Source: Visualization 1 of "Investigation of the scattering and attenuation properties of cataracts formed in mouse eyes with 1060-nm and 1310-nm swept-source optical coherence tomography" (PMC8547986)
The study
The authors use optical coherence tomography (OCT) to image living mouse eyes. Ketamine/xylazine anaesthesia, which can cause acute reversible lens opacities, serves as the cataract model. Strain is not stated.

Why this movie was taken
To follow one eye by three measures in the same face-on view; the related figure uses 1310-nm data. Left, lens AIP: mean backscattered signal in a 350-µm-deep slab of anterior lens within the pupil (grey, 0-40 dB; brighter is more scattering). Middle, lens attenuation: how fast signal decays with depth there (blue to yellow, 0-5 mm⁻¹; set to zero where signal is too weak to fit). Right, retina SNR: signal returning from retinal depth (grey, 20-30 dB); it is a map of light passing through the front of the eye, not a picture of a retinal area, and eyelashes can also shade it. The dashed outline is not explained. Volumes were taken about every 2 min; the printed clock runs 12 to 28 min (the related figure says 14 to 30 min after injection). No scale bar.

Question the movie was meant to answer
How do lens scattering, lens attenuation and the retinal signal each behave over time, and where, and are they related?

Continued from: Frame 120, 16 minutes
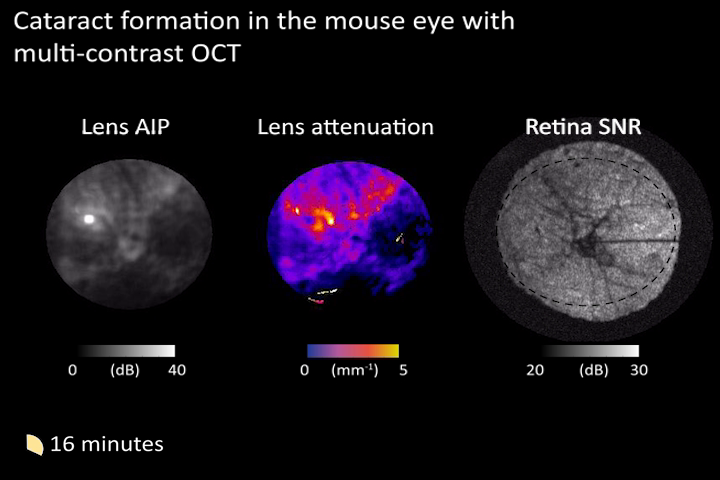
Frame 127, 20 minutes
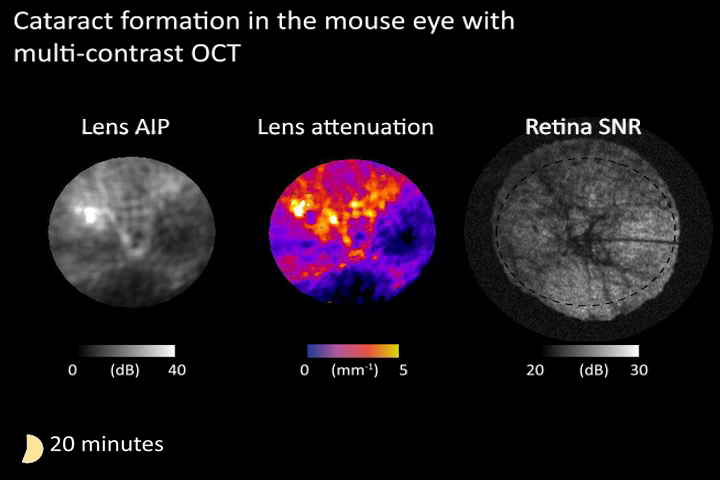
This fourth pass over 16 to 20 minutes adds no new measurement, but it shows the opacity converging on a shared centre. By 18 minutes the V arms have strengthened and isolated foci lie near the tip. By 20 a row of foci runs from the second band toward that tip, making a three-armed figure. Around the island its arms are roughly 90° apart and span about half a circle, unlike a symmetrical three-armed Y. In other work mouse anterior sutures form Y or double-Y patterns that vary with depth (PMC13168428), so the figure could be part of a more complex suture, or some arms may be hydration-affected fibre bundles; this movie cannot decide.

The clear sector's unfittable core shrinks inward at low attenuation, while its border with the V arm stays sharp, supporting mild change throughout rather than invasion from the arm.

Retinal signal also dims along the pupil rim. With the map mirrored, the loss is largest on the cloudy side and smallest beside the lower clear sector. Peripheral lens may be clouding there too, although iris shading at the pupil edge could contribute.

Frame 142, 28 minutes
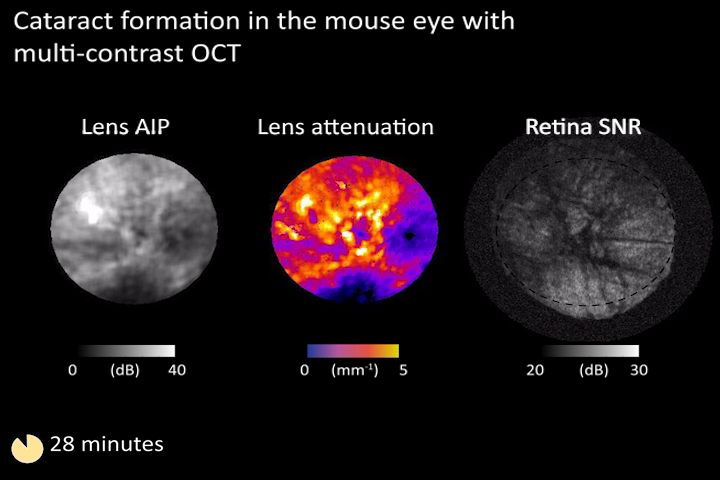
The fibres around the low central island pass into strong scattering one group at a time, although this fourth pass over 20 to 28 minutes adds no new measurement. The flank toward the cloudy half has intensified by 22 to 24 minutes, the clear-sector flank builds into a bar by 26, and the focus below the island peaks at 28, while the island itself stays low. If these are fibre tips meeting near a suture, each group probably crosses its scattering threshold separately as hydration becomes uneven.

The boundary I described as holding is only temporary: the straight edge against the clear sector becomes ragged by 28 minutes as foci form along it, and the low bridge joining the two clear sectors partly fills. Fibre alignment therefore seems to delay spread rather than block it, though late scattering of the border fibres themselves would look similar.

Retinal signal falls steadily and its main shadows appear broader, consistent with wider groups of fibres diverting light.

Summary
The mouse lens is transparent because its ordered, crystallin-filled fibres keep refractive index nearly uniform; the aqueous humour helps set their water balance. Under ketamine/xylazine, this lens clouds unevenly. At 12 minutes it scatters weakly, but a faint V, a low central island and two clearer sectors are already present. From 12 to 20 minutes, patches strengthen and merge along the V and a second band, fastest between 16 and 18. Attenuation then creeps up and takes a further step between 26 and 28, when foci ring the island. From 28 to 30 attenuation levels while backscatter brightens almost uniformly, perhaps partly from alignment. Retinal signal falls throughout to 28 minutes, then stays low. The speed suggests water shifts making index uneven within or between fibres. The cause is not measured here, but in other mouse work hypertonic drops, not hypotonic ones, raised anterior lens scattering (PMC4605377), and keeping the eye wet limited opacity under another xylazine mixture (PMC7081593), which favours dehydration. Repeated 12-minute frames are replays: no recovery was recorded, so reversibility is untested.

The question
Largely answered for this eye. Between the 12- and 30-minute frames, mean backscatter rises about 15 dB and attenuation about 1.6 mm⁻¹, most in the half around the reflection and V, while displayed retinal signal falls about 2 dB, or roughly 3 to 8 dB by region after subtracting background noise. The measures are related over time but not in lockstep: they climb together to 20 minutes, but around 26 backscatter rises before attenuation. In space they agree well once the retinal map is read as a left-right mirror image of the lens maps. Retinal loss then follows backscatter gain closely, light persists behind the low island, and its strongly attenuating flanks are dark. A simple estimate of loss in the anterior slab nearly matches the retinal loss, with some extra over the clearest tissue that deeper lens, cornea or focusing could supply. One eye cannot establish causation or a general correlation.

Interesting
1. Lens pattern and retinal shadows move together vertically but oppositely horizontally at every step, and their shapes match best when one map is flipped. A mirrored display is by far the simplest explanation; parallax is less likely. Highly confident. Test by marking one side of the eye, or checking the scan orientation of both maps. Fine early shadows in the clear sectors still suggest some deeper source, such as posterior sutures; low to moderate confidence. Test with full-depth lens OCT and suture staining.

2. Two sectors remain least attenuating throughout. Their fibres may regulate water better, or the overlying cornea may lose less water. Confident in the pattern, unsure of cause. Test by lubricating or covering the cornea, rotating the animal, and comparing both eyes.

3. Strong foci flank a persistently low island that keeps transmitting light to the retina for 18 minutes. Fibre tips may be more vulnerable than the junction between them, although the arms' spacing does not fit a simple symmetrical Y. Low to moderate confidence in the mechanism. Test by imaging at several beam angles, following recovery, then mapping fibre membranes and swelling by confocal microscopy.

